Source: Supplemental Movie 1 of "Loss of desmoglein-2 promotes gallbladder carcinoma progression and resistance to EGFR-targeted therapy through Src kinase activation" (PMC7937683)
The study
The authors use patient tissue, mouse tumours and two human gallbladder carcinoma cell lines, SNU308 and JCRB1033, carrying a control shRNA (shCtrl) or an shRNA against the desmosomal cadherin Dsg2 (shDsg2), to test what Dsg2 does in growth, migration and signalling.

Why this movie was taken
It is one of four movies of the cell migration assay. Cells were grown for 24 h on each side of an Ibidi culture insert; the insert was then removed, fresh medium was added, and the cells were filmed live at 37 °C, 5% CO2, with a 20x objective. The caption does not say which line or shRNA is shown; shCtrl cells are likely from the movie order, but this is unsure. Single greyscale panel, apparently transmitted light with no fluorescent marker; black side bars are padding. The paper gives 12 h of filming, but the frame interval as 15 min in one place and 5 min in another; 73 frames would fit 10 min. No clock or scale bar.

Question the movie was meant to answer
How do these cells move after the insert is removed, and how far do they travel?

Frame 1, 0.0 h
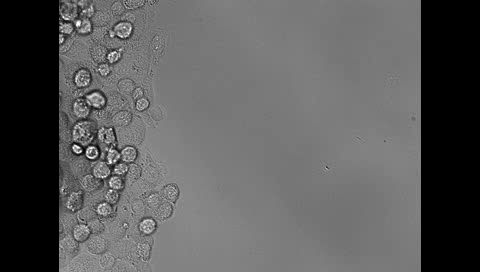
Human gallbladder carcinoma cells form an epithelial sheet that has just been given free space on one side. In such sheets, neighbours are held together by adherens junctions and by desmosomes, where cadherins such as Dsg2 couple the keratin networks of adjacent cells. A cell at a free edge typically pushes out an actin-driven lamellipodium, grips the substrate through integrins and pulls forward by myosin contraction, while its junctions decide whether followers are towed along or left behind. The assay tests how cells balance this traction against cohesion, and whether Dsg2 shifts it. Lifting an insert exposes the edge with less injury than scraping, so the response should mostly reflect lost confinement, plus fresh medium.

At this moment the sheet is still near the insert's former boundary. Its margin is fairly straight but slightly uneven, and the gap is empty of obvious cells; the opposing front is out of view. Thin, well-spread cells barely refract light and reach the edge, some with faint skirts that are probably early lamellae. Many rounded, refractile cells sit among or on top of them, and could be loosely attached, mitotic or dying; one frame cannot separate these. Unlabelled, the movie shows neither junctions nor Dsg2.

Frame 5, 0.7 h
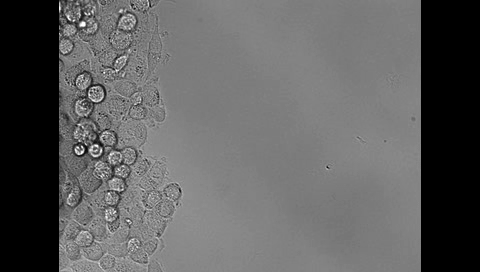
The freed margin is remodelling more than advancing. Over these 40 minutes, edge cells push thin, ruffled lamellae a short way into the gap, most clearly in the middle of the front, while most cell bodies hold position. This fits an early phase in which cells at a new edge build actin protrusions and fresh integrin adhesions before traction can move the body. One upper edge cell instead lengthens along the margin, probably stretched between neighbours or under tension along the free edge. No cell has broken away, so cohesion is holding so far, though which junctions carry the load is unknown.

Behind the edge, the rounded cells are changing in both directions. Two irregular or tapered ones become smooth spheres, probably by drawing in attachments, whereas a small bright pair near the margin loses refractility, as if flattening or settling into the sheet. Near the lower margin, a large sphere loses its bright rim, and by 0.3 h a flat, granular cell beside it has given way to two small pale bodies and a bright one. Settling of one cell and division of the other would fit, but overlapping cells cannot be excluded.

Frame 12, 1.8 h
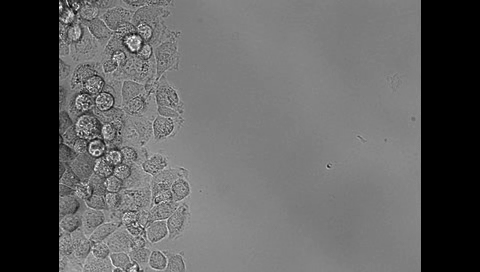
The front has moved from remodelling to collective advance: edge cell bodies now follow their lamellae into the gap, in places by about one cell diameter, while fixed substrate marks stay put. The margin-stretched upper cell broadens and ruffles toward the free space but keeps a thin tail to the cells below, so its elongation was transient. Below it, three edge cells move out as a cluster. The space behind them widens but remains bridged by thin processes and probably flat follower lamella, suggesting that leaders pull faster than followers respond while contacts hold. Advance is uneven: a notch below this cluster hardly moves. No cell detaches, although Dsg2's share of that cohesion cannot be read here.

The rounded cells differ in fate. Most persist and some shift with the sheet; one small sphere loses refractility, probably settling. Another, near the top, brightens and becomes irregular, consistent with blebbing, though mitotic rounding or death cannot be distinguished.

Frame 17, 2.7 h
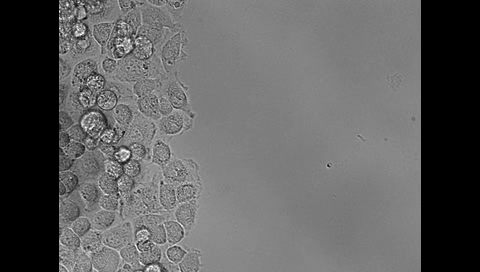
The sheet is advancing as a coupled group, with followers closing up behind leaders. Much of the front gains roughly half a cell diameter. Behind the upper three-cell cluster, follower bodies move forward and refill the space, while the small middle cell drops back between its two partners. This supports flexible contacts that transmit pull yet allow neighbours to change places, though Dsg2's role remains unseen.

Below them, the notch cell briefly extends a lobe, then becomes compact and moves mostly along the margin, while its lower neighbour spreads a broad lamella. The notch may therefore partly close sideways. The upper edge cell narrows along the margin again, so its elongation fluctuates rather than having resolved, perhaps under tension from neighbours.

One sphere deeper in the sheet abruptly loses its bright rim, leaving granular, fragment-like material. Collapse or death seems likelier than orderly settling, but is unproven.

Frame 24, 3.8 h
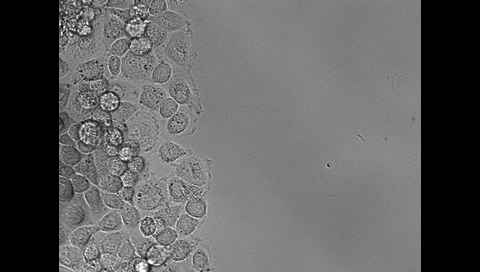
The sheet keeps advancing at a similar pace, about another half cell diameter, while cells rearrange within it and none breaks away. Behind the upper three-cell cluster, a follower moves outward and along the margin into the space between the cluster and the upper edge cell, probably exchanging contacts as it goes. That edge cell broadens again and spreads a lamella outward, so its elongation remains reversible.

The notch cell now moves mainly outward and tapers toward its lower neighbour, which still leads with a broad lamella. Being towed through a contact would fit, as would its own protrusion. The notch itself stays open, so the sideways closure suggested earlier has not happened. Behind it, a large flat follower extends a ruffled skirt into the vacated space, evidence that followers generate protrusions too and are not simply dragged.

At the margin just below the broad leader, a compact edge cell loses its smooth outline between 3.0 and 3.2 h and becomes a granular mass, which the leader's lamella then covers. It may be losing grip or dying; either way it gives up its free edge without leaving the sheet.

The rounded cells mostly persist as a clump.

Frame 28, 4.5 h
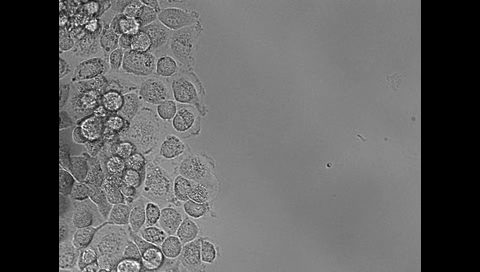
The sheet keeps advancing, but more slowly: most leaders gain about a quarter of a cell diameter, while the upper cluster and the broad lower leader keep wide lamellae in front. More of the movement is now reshuffling within the sheet, and no cell leaves it.

The notch cell loses its taper toward the lower leader, briefly points along the margin toward the upper cluster, then becomes compact with almost no outward gain. This weakens steady towing by the lower leader; more likely its grip or contacts turn over while it fails to hold a polarity. The notch stays open, although the flat follower below it narrows and shifts toward it.

Farther down, a granular, overlapping pair a few cells behind the edge lengthens, separates along the margin and settles among flat neighbours. Loose cells inserting into the sheet would explain this; recent daughters are possible, but no division was seen. Other rounded cells stay clustered, some more sharply outlined, so integration is selective.

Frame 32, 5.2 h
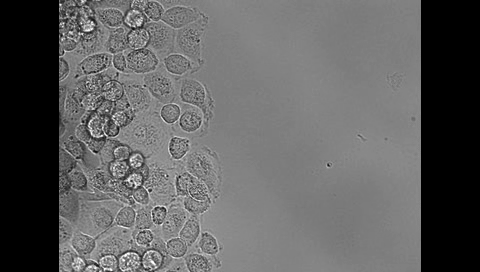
The sheet keeps its slow collective advance, with edge bodies gaining roughly a quarter to a third of a cell diameter, and it now recruits a follower into the front. The cell that had been moving in between the upper edge cell and the three-cell cluster changes from round to elongated and spreads a lamella to the free margin. A follower can thus gain polarity and grip once space opens, probably without cutting its contacts.

The notch cell points briefly along the margin, then moves outward and becomes angular, so its stall was temporary, though it still trails both neighbours. At the lowest part of the front, two adjacent edge cells slide apart along the margin, each with a small protrusion.

Deeper in, a thin process between two cells lengthens but persists, consistent with a contact under tension. The granular pair becomes compact and rough-edged, so my earlier reading that it had settled looks premature; blebbing or weak adhesion is possible.

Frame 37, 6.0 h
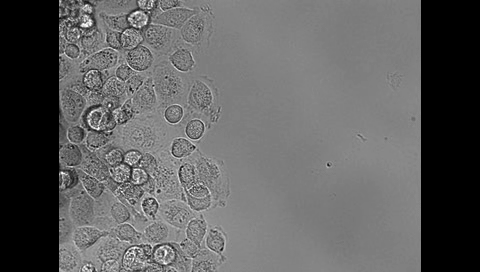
The sheet keeps its slow coupled advance, with leaders gaining about a quarter to a third of a cell diameter and none breaking free, but places at the front prove reversible. The follower recruited last time soon withdraws its lamella and becomes compact, leaving a new indentation between advancing neighbours. Open space alone therefore does not sustain polarity; weak adhesion or neighbour tension could explain the retreat.

Below the broad lower leader, the granular former edge cell loses its place more fully. Its lower neighbour first meets it along a sharp, curved border; by 5.8–6.0 h the granular body forms a cap inside that neighbour's single smooth contour. Overlap would explain this, and so would early engulfment as in entosis, where a contractile cell pushes into a softer, attached neighbour (PMC5505699).

In the three-cell cluster, the leader moves outward behind a ruffled lamella while its lower partner rounds up and lags. The notch cell points outward but gains little.

Deeper in, the thin process shortens as its two cells draw closer, so this contact probably held under load. Beside a rounded clump, one cell turns irregular and bleb-like, then flattens within about half an hour, so such blebbing need not mean death.

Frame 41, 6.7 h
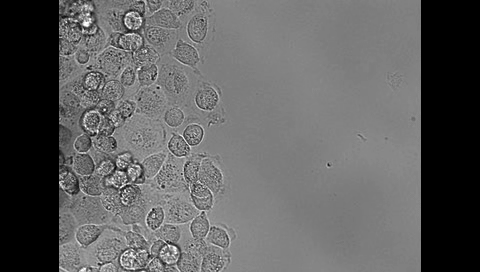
The front's protrusions turn over faster than the sheet advances. The broad lower leader keeps its lamella for about 20 minutes, then pulls most of it back and becomes compact, so its margin retreats slightly. The upper edge cell also narrows. Meanwhile the lowest front gains ground: one edge cell that lay along the margin turns outward behind a new lamella. The failed recruit re-elongates and moves out again, so its retreat was a pause. Leadership probably shifts as adhesions and polarity renew.

The notch cell briefly sends out a thin process, then slips back while the cluster's lower partner moves along the margin to meet it. The notch thus narrows sideways without its cell advancing.

Beside the deeper clump, a flat cell rounds into a smooth sphere and within about 30 minutes spreads into a tapered shape. No daughters appear, so reversible contraction or detachment fits better than division. Below it, a long, thin cell or process disappears, probably by retraction, as flat neighbours occupy its place.

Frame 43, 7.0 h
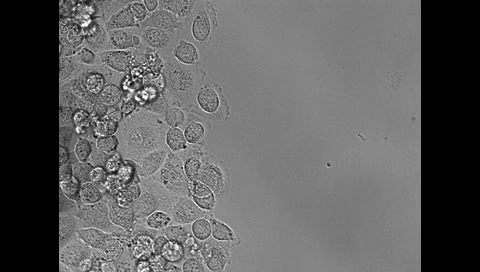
Two layers now behave differently: the adherent sheet creeps forward, while the loose cells on top change abruptly. Within about ten minutes a bright, granular clump appears over flat cells a few rows behind the upper front, as two refractile spheres nearer the top vanish and leave spread cells in view. Loosely held cells or dying fragments probably drifted or rolled there, since crawling would have to be unusually fast, but rapid blebbing of cells already in place cannot be excluded. Farther down, the large sphere beside the deeper clump becomes irregular and bright, then shrinks to a rough remnant, more like collapse than settling; a small focus change may exaggerate this.

At the margin, bodies gain at most about a fifth of a cell diameter. The three-cell cluster's leader keeps a broad lamella, the recruited follower loses its taper again, and the lowest leader elongates outward while its neighbour rounds. Polarity thus still turns over cell by cell, with no adherent edge cell seen breaking away.

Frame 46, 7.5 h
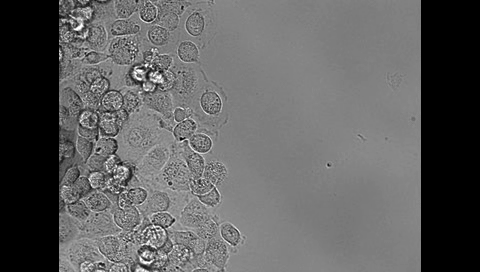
The sheet probably adds a cell by division while its front barely advances. The middle cell of the three-cell cluster, which has sat round and smooth behind its partners for about three hours, pinches into two near-equal lobes by 7.2 h. Ten minutes later these lie apart with irregular outlines; by 7.5 h one is compact and bleb-edged and the other is a small, ragged body at the rim of the large follower. An actomyosin ring would explain so fast and symmetric a cut; two overlapping cells sliding apart is less likely, but no chromosomes are resolved. The long round phase could be a slow mitosis or simply poor adhesion.

Beside this event, the notch cell moves outward while the cluster's lower partner slides along the margin into the notch, so they nearly trade places while staying in contact. The broad lower leader again withdraws its lamella. The lowest leader moves out as a compact cell while its round neighbour flattens behind it, perhaps keeping contact through thin lamella. The upper bright clump stays put but regroups into a few spheres, favouring loosely held cells over crawling ones.

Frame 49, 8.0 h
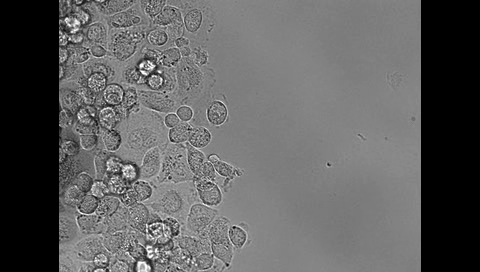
The sheet now appears to be dividing at its margin while it migrates. The two products of the earlier split have become small, smooth spheres of similar size lying side by side, which strengthens division. Both stay attached near the front, as daughters with retained contacts would.

Two more edge cells change violently. The broad lower leader, rounded at first, within ten minutes throws out a granular, blebbing body beyond the margin; by 8.0 h a compact cell lies behind an elongated one with ragged blebs. Higher up, the recruited follower stays round until 7.8 h, then gives way to two small spheres and a granular piece. Weak cortical anchoring during cytokinesis could produce such blebs, but apoptotic fragmentation remains possible, especially in the upper cell, whose products are unequal.

The three-cell cluster's leader retracts its broad lamella and slides along the margin, while the flat follower above it spreads to the edge. Only the lowest leader clearly advances, by about a third of a cell diameter.

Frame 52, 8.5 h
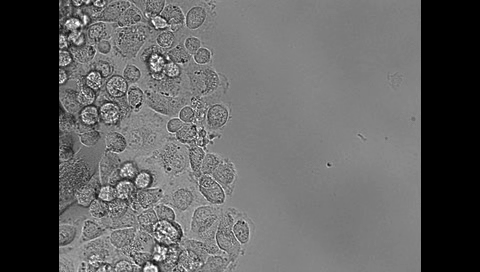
The blebbing edge cells are mostly recovering, so last time's violent changes now look more like division than death. The failed recruit's products, rough-edged at first, become two smooth spheres of similar size; this corrects my reading of unequal, possibly apoptotic pieces. The lower leader's ragged body rounds up, then flattens behind a new lamella beside a compact, probable sister. Dividing cells are known to bleb at their poles as the ring raises internal pressure, and to retract the blebs as the membrane is re-anchored to actin (PMC6933522). The first pair remains round well over an hour after splitting, so respreading is not uniform.

Two more edge cells follow a similar course. The flattened neighbour of the lowest leader erupts by 8.2 h into a row of blebs at its opposite ends and calms within about twenty minutes, leaving pale bodies whose number is unclear. The three-cell cluster's lower partner, beside the first pair, stays smooth until 8.2 h, erupts by 8.3 h and leaves two granular patches, whose fate is undecided.

Migration continues modestly, by about a quarter of a cell diameter. Deeper in, neighbours separate and expose a smooth area that could be a gap or a very large, thin cell.

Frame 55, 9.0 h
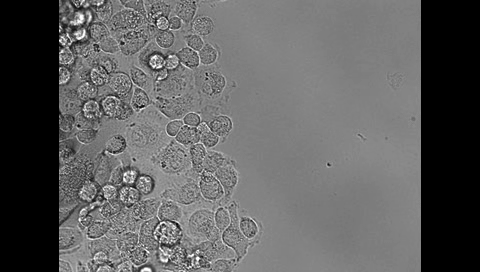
The three-cell cluster's lower partner now recovers from its eruption, giving the clearest support yet that these events accompany division rather than death. Its two granular patches draw in within about 20 minutes, one slightly before the other; by 9.0 h two compact, smooth-edged cells fill the space up to the cluster's leader. Behind the lowest leader, where the other cell erupted, a small oval cell and a fainter companion now lie side by side, a weaker case. The first pair remains mostly round and pressed against its neighbours, so respreading still varies between cells.

A cell just behind the lower front starts blebbing by 8.7 h and ends as refractile fragments, its fate open. Near the top, a bright irregular cell gives way to two small spheres, a possible division.

Advance is uneven: the lowest leader gains roughly a third of a cell diameter behind its lamella, while its neighbour stretches along the margin, probably under tension between contacts. Deeper in, an oval cell becomes angular, as if spreading against neighbours.

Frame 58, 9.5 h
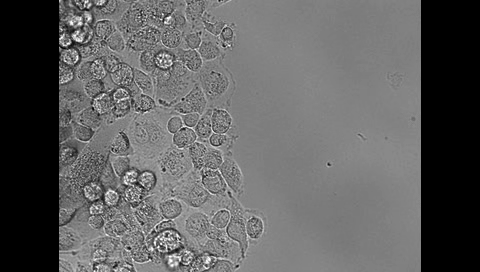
The margin goes through another violent rounding while the sheet creeps on. Near the top, a smooth edge cell, probably the upper edge cell followed from the start, lifts into a bright sphere by 9.2 h, erupts into blebs by 9.3 h, and by 9.5 h two bodies occupy its place: an angular, already spreading cell and a small oval one with ragged remnants. The sequence fits mitotic rounding and blebbing cytokinesis, but partial death remains possible.

Deeper in, a bright sphere beside a granular cell gives way to two stacked halves with a sharp line between them. This may be a division, or the sphere pressing against its neighbour.

The smooth area I called a possible gap now looks more like the broad lamella of a very large cell, because its granular body moves outward behind it. The flat cell beside it still carries two nucleus-like outlines, recognisable since about 5 h. It has stayed flat throughout, so if failed cytokinesis made it binucleate, that probably happened before filming.

The lowest leader gains about a third of a cell diameter. Its neighbour draws out a longer process along the margin toward the cell above, probably a contact under tension.

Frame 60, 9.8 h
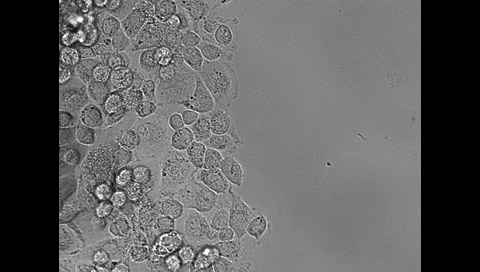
The sheet mostly respreads and re-forms contacts here; its front gains about a fifth of a cell diameter. At the top margin, the ragged oval becomes a smooth, larger cell and broad lamella surrounds it and its neighbour, strengthening division over partial death. A small round cell below the three-cell cluster's leader also flattens and points into the gap, while two small cells behind it stay round.

The lowest leader's stretched neighbour loses its lower tail within ten minutes and becomes broad and triangular, shortening its upper process. A rear adhesion probably let go, allowing the body to recoil and spread while still touching its neighbours.

Near the front, the granular cap held inside a cell's contour since about 6 h has shrunk to a sliver at 9.7 h and is gone by 9.8 h. Breakdown of an engulfed cell would explain this, as would an overlapped cell slipping free.

Deeper in, the very large cell's granular body moves further outward, supporting one migrating cell. The spheres above it draw together, so some probably ride on it or pull on mutual contacts. The stacked halves lose their sharp dividing line, which leaves my suggestion of division there less certain than overlapping cells.

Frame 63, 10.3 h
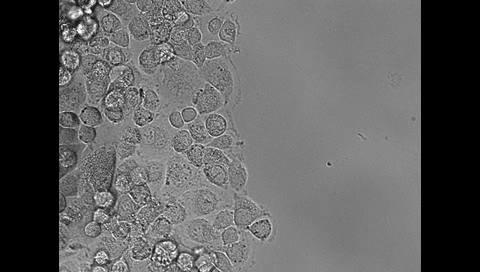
Several loose cells now join the adherent layer deep in the sheet, while the front barely advances. Beside the very large granular cell, one rough-edged cell rounds up by 10.2 h and becomes angular by 10.3 h, while two or three adjacent spheres lose their bright rims and spread among flat neighbours. Other spheres alongside stay refractile, so focus alone is an unlikely cause; these cells probably gained substrate or neighbour adhesion. Integration remains selective.

The large cell's outward side simultaneously sharpens from a diffuse rim into a straight, dark border. It has probably withdrawn lamella and tensed its cortex there, although incoming cells may be pressing against it. Its earlier outward movement is therefore not sustained.

At the margin, the tapered cell behind the flat upper leader loses its thin tip and becomes compact, as if a tail contact released. The lowest leader gains about a fifth of a cell diameter, and the flat cell below it spreads outward. The first pair of probable daughters stays round, still slow to respread.

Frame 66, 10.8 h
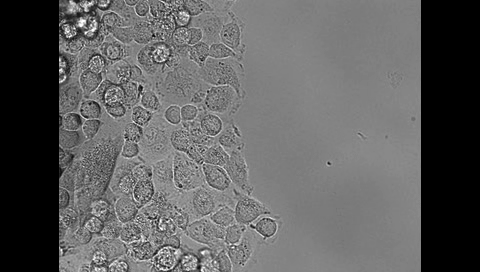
The upper front regains traction, and several bodies now follow their lamellae. The cell behind the flat upper leader moves little until 10.7 h, then shifts outward by about a third of a cell diameter within ten minutes, leaving a small granular piece at its former rear. Release of a rear adhesion would explain this jump, though the piece could be a separate small cell. The flat leader's body spreads into its smooth lamella, whose edge becomes ruffled. The three-cell cluster's old leader goes the other way: compact and without a lamella, it falls back by about a third of a cell diameter while its neighbours advance.

At the top margin, the small oval cell flattens by 10.7 h, so both products of the upper edge cell's rounding have now respread, further favouring division over death. The first pair only broadens slightly. The lowest leader stays compact and gains about a quarter of a cell diameter.

Deeper in, two cells beside the very large one become compact while its upper outward corner advances again, so its withdrawal was brief and their pressing on it seems less likely. The bright clump on a flat cell near the top gathers into a sphere, resting on it or possibly enclosed by it.

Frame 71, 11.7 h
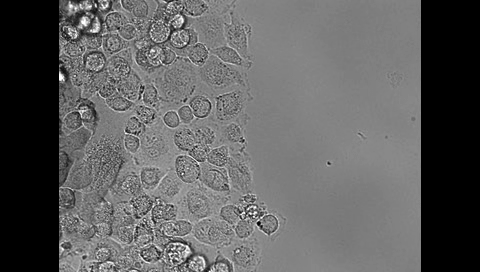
Another violent rounding at the margin now accompanies a stall of the lowest leader. Its triangular neighbour draws in to a compact, round shape by 11.2 h, turns granular, and between 11.5 and 11.7 h erupts into refractile blebs. Earlier cells recovered from this as two bodies, so blebbing cytokinesis is likely, but no daughters are resolved and death remains possible. The leader keeps its lamella but gains little, perhaps from losing grip or neighbour support.

Higher up, leadership changes hands. The cell behind the flat leaders gains more than half a cell diameter and reaches the margin, while the three-cell cluster's old leader, now a round cell without a lamella, falls back about half a diameter and slides a full diameter along the margin to lie behind it. A leader can thus be demoted to follower while the sheet stays continuous. The first pair stays round more than four hours after splitting.

Deeper in, one refractile sphere fades into the flat layer by 11.5 h while a nearby cell regains a bright rim, so attachment changes both ways. The two nucleus-like outlines persist, supporting a binucleate cell. The very large cell's straight outward border softens, probably as tension falls or it respreads.

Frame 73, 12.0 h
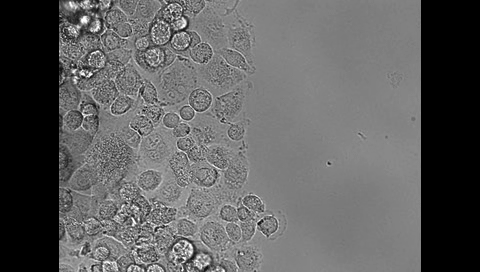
The sheet ends the 12 hours proliferating more than advancing. The blebbing edge cell recovers: its ragged pieces become two bodies by 11.8 h and two smoother, compact cells by 12.0 h, favouring cytokinesis over death. The flat pair behind them also separates, so the compact group there reflects rearrangement as well as probable division. The lowest leader keeps its lamella but gains almost nothing.

Behind the middle front, the former notch cell, long since passed by the margin, lengthens by 11.8 h and is replaced by two small, similar cells by 12.0 h, a probable division without visible blebbing. Its large, smooth neighbour, probably the once-flat follower, turns granular, then two-lobed, and may be dividing too.

Deeper in, cells in the lower group erupt into refractile blebs, fate open. The very large cell's granular body rounds and moves outward as its straight border disappears, probably as cortical tension falls.

No edge cell detaches and the gap stays open in view, so cohesion has outlasted repeated rounding, though Dsg2's share remains untested here.

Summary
These gallbladder carcinoma cells enter free space as a coupled epithelial sheet: edge cells pull with lamellae, followers spread into the space behind them, and cell-cell contacts limit separation. At 0 h the sheet had a fairly straight margin. By 0.7 h edge cells had built lamellae, and by 1.8 h their bodies followed. Nearly half of the total advance came by 4.5 h; the front then halved its pace, quickened again between about 7.5 and 9.8 h, and slowed to the end. Leadership was unstable: cells gained lamellae, lost them and rounded up, followers entered the front, and one long-standing leader fell back behind a follower (10.3–11.7 h).

From 7.2 h, repeated rounding at or near the margin, often with violent blebbing, usually ended in two compact bodies, so the sheet was probably dividing while it migrated. Deeper in, loose spheres rested on the adherent layer; some joined it (10.3 h), while others collapsed or fragmented. No adherent edge cell visibly broke away. Adherens junctions and desmosomes probably supplied this cohesion, but neither was labelled.

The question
The movie answers it partly. The cells move collectively: lamella-led and uneven, with frequent neighbour exchange and no sustained single-cell escape (1.8, 2.7, 5.2, 6.0 and 11.7 h). The visible front travels about five compact-cell diameters: a little over two by 4.5 h, then about one more by each of 7.5, 9.5 and 12 h. Its speed is about 0.6 diameters per hour to 4.5 h, 0.3 to 7.5 h, 0.55 to 9.8 h and 0.3 after that. The second quickening coincides with divisions and respreading at the margin, but whether they drive it is unknown. In a companion movie of similar-looking cells the front goes about twice as far in as many frames, but its line and shRNA are unstated too, so this comparison cannot show Dsg2's effect. Without a scale bar or clock I cannot give a firm distance or speed, and the times depend on an uncertain frame interval. The opposing front is never seen, so closure is unmeasured.

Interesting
1. Cells at or near the margin round, bleb and recover, usually as paired bodies (8.0–9.0, 9.2–9.8 and 11.5–12.0 h); an earlier pair, born at 7.2 h from a cell already round for about three hours, stayed round to the end. Blebbing is normal in cytokinesis but grows when membrane-cortex anchoring fails (PMC6933522), so this could mean weak anchoring and slow adhesion recovery. I am fairly confident of division, less of its cause. Test with H2B, myosin and ezrin reporters plus a caspase sensor, in shCtrl and shDsg2 cells.

2. Very large, flat cells lie behind the front, one with two nucleus-like outlines from about 5 to 12 h. It never rounds in the movie, so failed cytokinesis or fusion would probably predate filming; overlap is also possible. Binucleation is moderately likely. DNA and membrane labels, lineage tracking and mixed-colour cultures would separate them.

3. Cells may enter one another. A granular edge cell becomes a cap inside its neighbour's outline (5.8–6.0 h), shrinks and is gone by 9.8 h; near the top, a sphere appears ringed by a flat cell from about 10.8 h. Entosis follows loss of matrix adhesion or mitotic rounding and needs ROCK (PMC5505699), but overlap could look the same, so engulfment is speculative. Integration of other loose spheres into the sheet is likely. Confocal stacks, viability dyes and ROCK inhibition would test these.

